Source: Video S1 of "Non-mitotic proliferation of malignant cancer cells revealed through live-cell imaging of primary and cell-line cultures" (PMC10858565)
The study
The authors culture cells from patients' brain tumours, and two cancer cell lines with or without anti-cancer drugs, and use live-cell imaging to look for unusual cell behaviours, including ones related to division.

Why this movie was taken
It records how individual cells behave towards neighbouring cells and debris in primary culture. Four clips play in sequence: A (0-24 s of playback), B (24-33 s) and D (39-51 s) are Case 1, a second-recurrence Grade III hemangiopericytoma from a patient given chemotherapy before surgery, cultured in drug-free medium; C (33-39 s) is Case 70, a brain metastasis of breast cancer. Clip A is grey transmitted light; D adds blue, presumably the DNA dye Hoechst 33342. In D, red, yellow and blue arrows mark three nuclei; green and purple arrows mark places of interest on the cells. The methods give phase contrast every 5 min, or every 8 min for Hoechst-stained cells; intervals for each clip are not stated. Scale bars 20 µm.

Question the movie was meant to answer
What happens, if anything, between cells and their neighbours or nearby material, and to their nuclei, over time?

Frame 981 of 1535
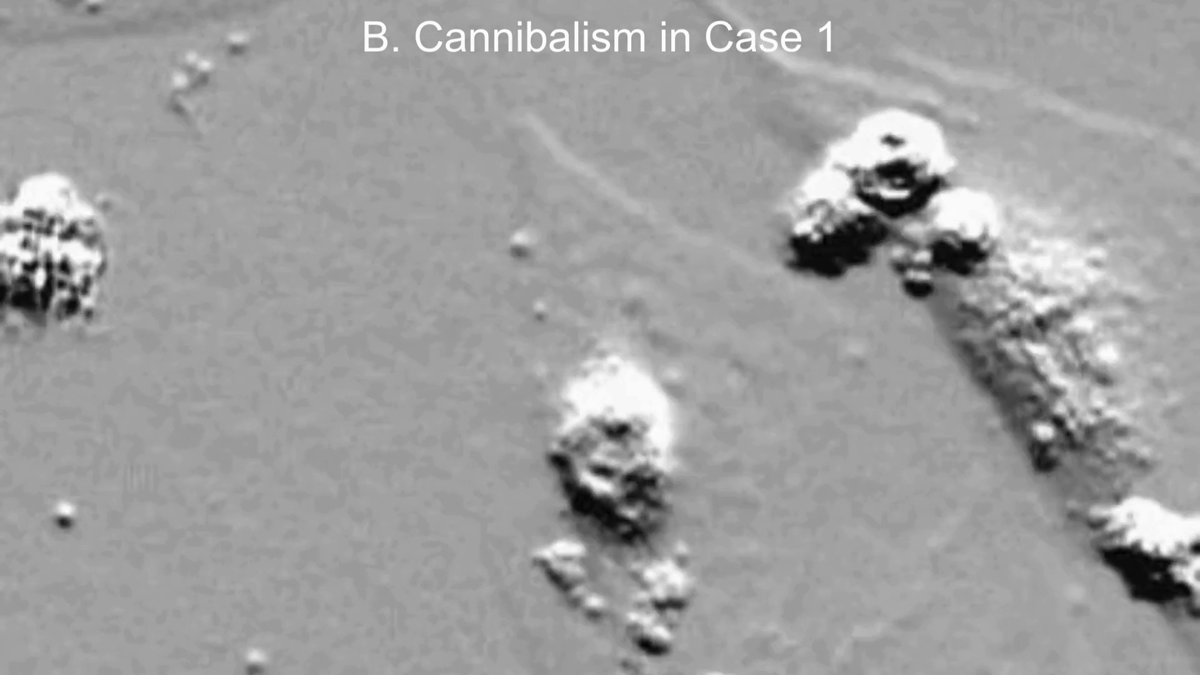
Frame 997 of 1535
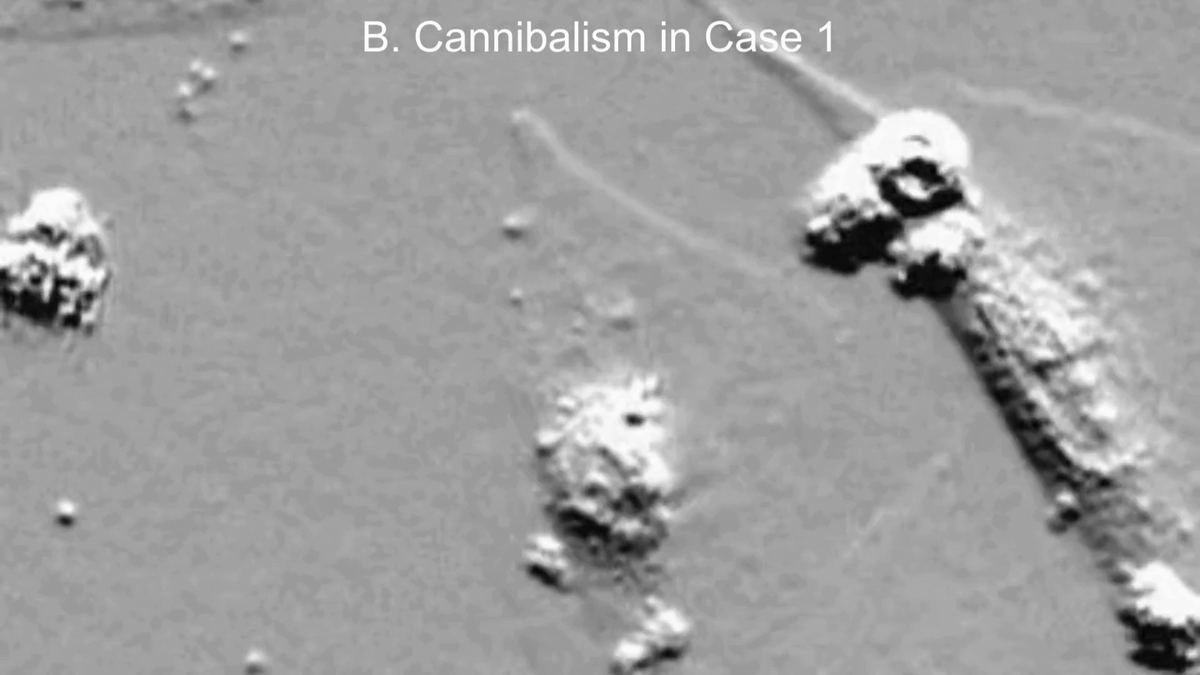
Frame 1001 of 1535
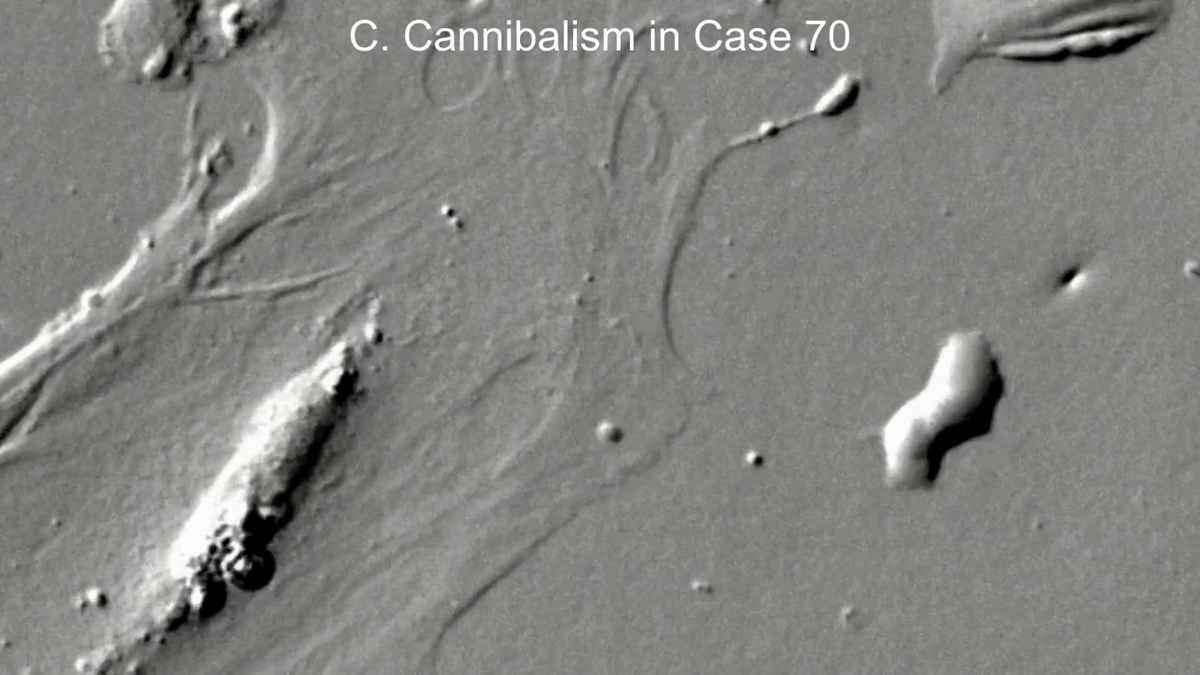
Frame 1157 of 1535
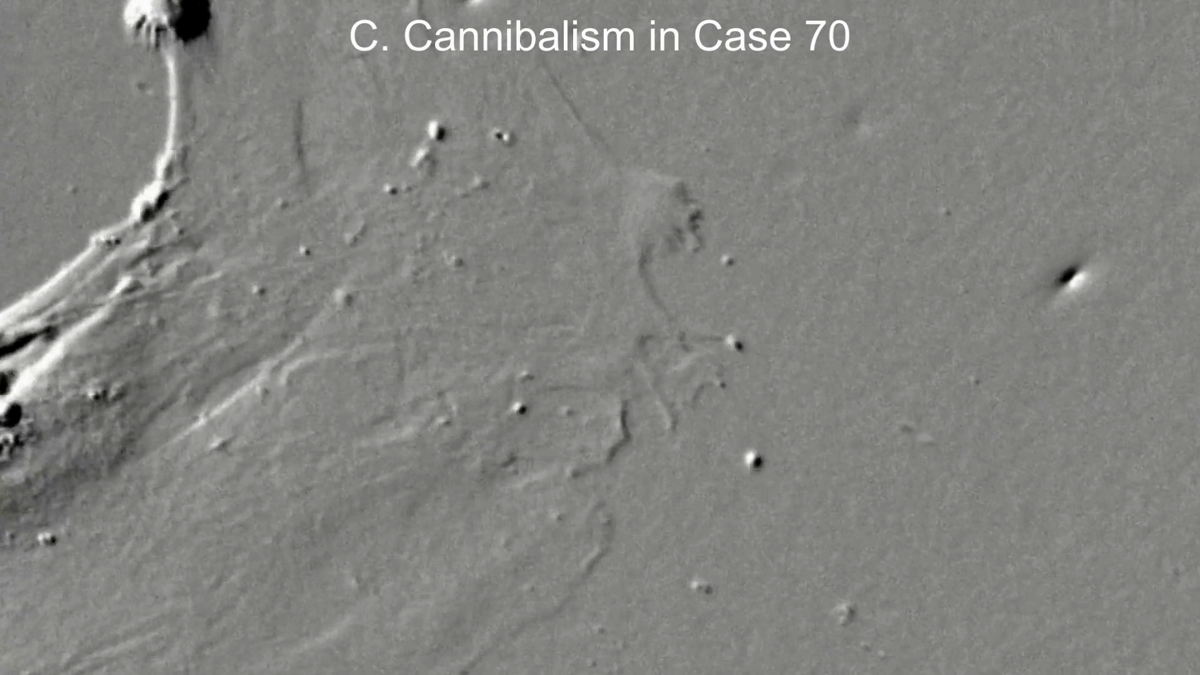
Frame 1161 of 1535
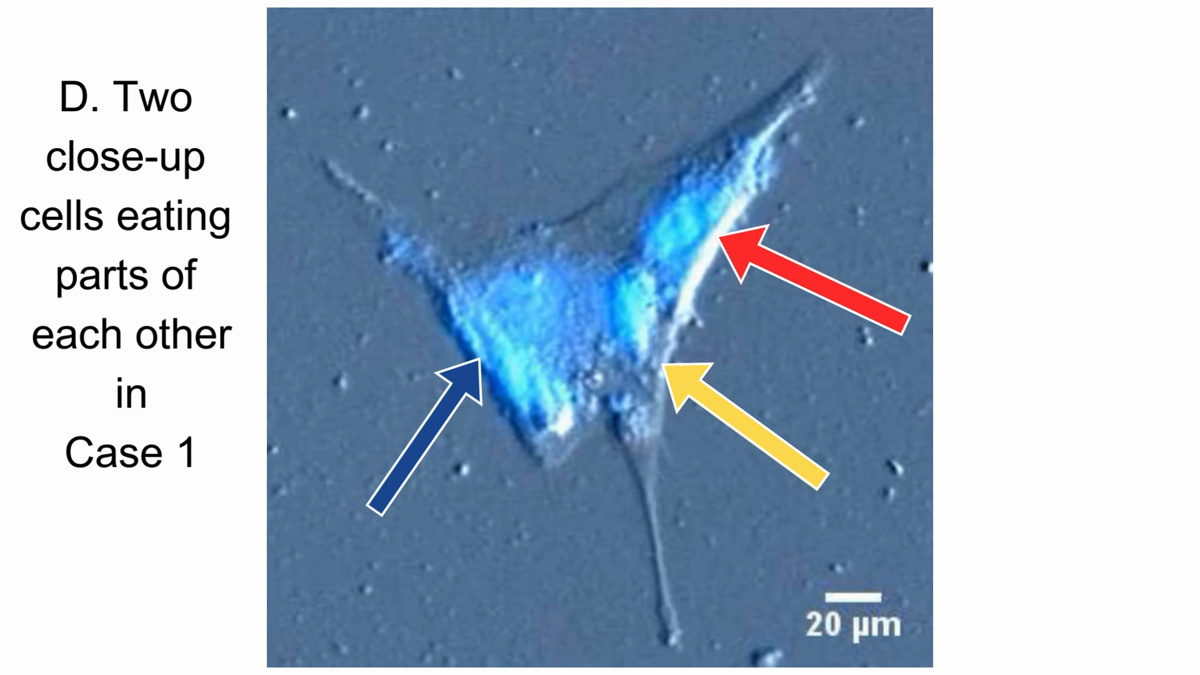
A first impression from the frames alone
A tethered body without a visible nucleus returns to a flat sheet and opens as a ruffled fan. Seen: a smooth refractile body has a fine line toward the sheet (frames 1005-1092), changes its corners, is a ruffled fan at the sheet edge by frame 1136, and only ribs remain at frame 1157, with no nucleus, vacuole or bulge left behind. Inference: it may be a shed cytoplasmic fragment pulled back and fused, which would be self-retrieval rather than cannibalism. Alternatives are a small motile or immune cell spreading very thin, or sliding beneath the sheet.

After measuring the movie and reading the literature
Tethered cell fragment returns and flattens into sheet
In one clip labelled cannibalism, a smooth blob with no visible nucleus, tied by a thin thread to a very flat cell, rounds up, jumps to the cell's edge, opens like a fan and thins away there without a visible swallowing pocket, which looks more like a piece of cell margin being taken back than one cell eating another, although no membrane or DNA label was used to prove it.

What is missing comes first: there is no DNA, membrane or cytosol label, and no footage of where the body came from. Nucleus, fusion and origin are therefore untested.

Clip C shows a very flat cell margin from a breast-cancer brain metastasis and, beyond it, a smooth bright body. The paper calls the sequence cannibalism. Its form is different from swallowing. The body sits almost still for two thirds of the clip, with a thin line or beaded remnant towards the sheet in 10 of 12 contrast-stretched frames. Around frames 1096-1108 it drops small pieces and rounds up, its outline falling from about 11,000 to 6,000 px2. It slides towards the sheet and jumps 98 px between kept frames 1123 and 1126. At 1129 its outline doubles as it opens into a ruffled fan, and by 1144 its relief signal is 6.5% of that at 1129. Faint ribs remain, without a visible bulge or vacuole. Drift and held frames do not explain this.

Some measurements do not help. The body is smoother than the granular cell beside it, but up to half its pixels are at display limits. Its relief signal fell 42% before it opened, so full recovery of material is not shown.

Across Case 70 clips I noted eight such bodies by eye. Two return to a sheet edge and thin out (clip C; a rod in Video S3F). One reaches the edge only. Three do not return while filmed, including a larger body that re-spreads by itself, a fragment in S4C and a small body that stays on its line. Two are ambiguous. Two are seen to form from spread cell material, but none is followed from origin to complete thinning. All come from one patient.

I judge tethered return of a cell's own margin about 62% likely. The most ordinary version is that the strand never closed, so the body was always part of the cell and nothing fused. A thinly spreading separate cell and slipping beneath the sheet remain live rivals.

The paper shows uptake of a shed portion by a different cell in Case 1 (Fig. 3B) and gives clip C one sentence. Reviews of blebbisomes and migrasomes do not, in the passages read, describe this return. It is a new case of a known kind, useful as a caution: this 'cannibalism' clip, and one 'tunneling' clip, may show retraction of a cell's own parts.

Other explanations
1. Small nucleated or immune cell spreading very thin on or beside the sheet, about 17%. For: ruffled spreading is what a living cell does; the S2H body re-spreads independently; nucleus not excluded because of saturation. Against: no bulge when thin, long-lived tether, no crawling away by 1156.
2. Slides under or against the sheet and keeps its own membrane, about 12%. For: ribs and edges persist at 1147-1156 and relief imaging cannot show a boundary. Against: the fan opens at the margin, not as a lump beneath it.
3. Engulfment (the paper's 'cannibalism'), about 6%. Against: no cup, vacuole or internal body seen. A quickly collapsed, flat phagosome cannot be excluded.
4. Loss by lysis or floating out of focus, about 3%. For: loss of signal. Against: the fan is attached and thins in place over 1129-1144.
Drift, splice or held frames: no evidence.

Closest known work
Nearest opened: PMC10858565 (source): a shed portion of one Case 1 cell is incorporated by another cell. Same: cytoplasmic piece taken up. Differs: in clip C the piece is tethered to a sheet and opens as a fan at its edge. What is left as new is only this form of return, 1 full event.
PMC12540046 (opened; commentary on blebbisomes): nucleus-free, motile pieces of about 10 µm, up to 20 µm. Same: large anucleate-looking body. Differs: free and blebbing; passages read do not describe return on a tether.
PMC11473597 (opened; migrasome review): vesicles of 0.5-3 µm on retraction fibres, left behind. Same: body on a strand. Differs: fate and structure; size cannot be compared because clip C lacks a scale bar.
PMC7842913 (abstract opening only): cell fragmentation after failed rear retraction.
PMC10167995 (abstract opening only): severed C. elegans axon pieces re-fuse; precedent for self-fusion.
PMC4552846 (abstract opening only): anucleate fragments bleb actively.
Ten searches of titles and abstracts found no tethered tumour-cell fragment drawn back and re-spread; that is weak evidence of novelty. Recoil of tails and retraction of processes is established knowledge.

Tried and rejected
Tested whether Video S4 clip C is the earlier recording of the same field, because its last frames show a similar two-lobed body beside a granular cell: by eye the landmarks do not match (no counterpart of the fixed dark-light mark, different surroundings), so it is a parallel case, not the origin. Texture as a nucleus test failed because of saturation. Summed relief was rejected as a mass measure, but its 42% fall before opening is reported. The upper body in clip C separates from its strand by 1060 and is not seen at 1072, with a small fan nearby afterwards; too ambiguous to count.

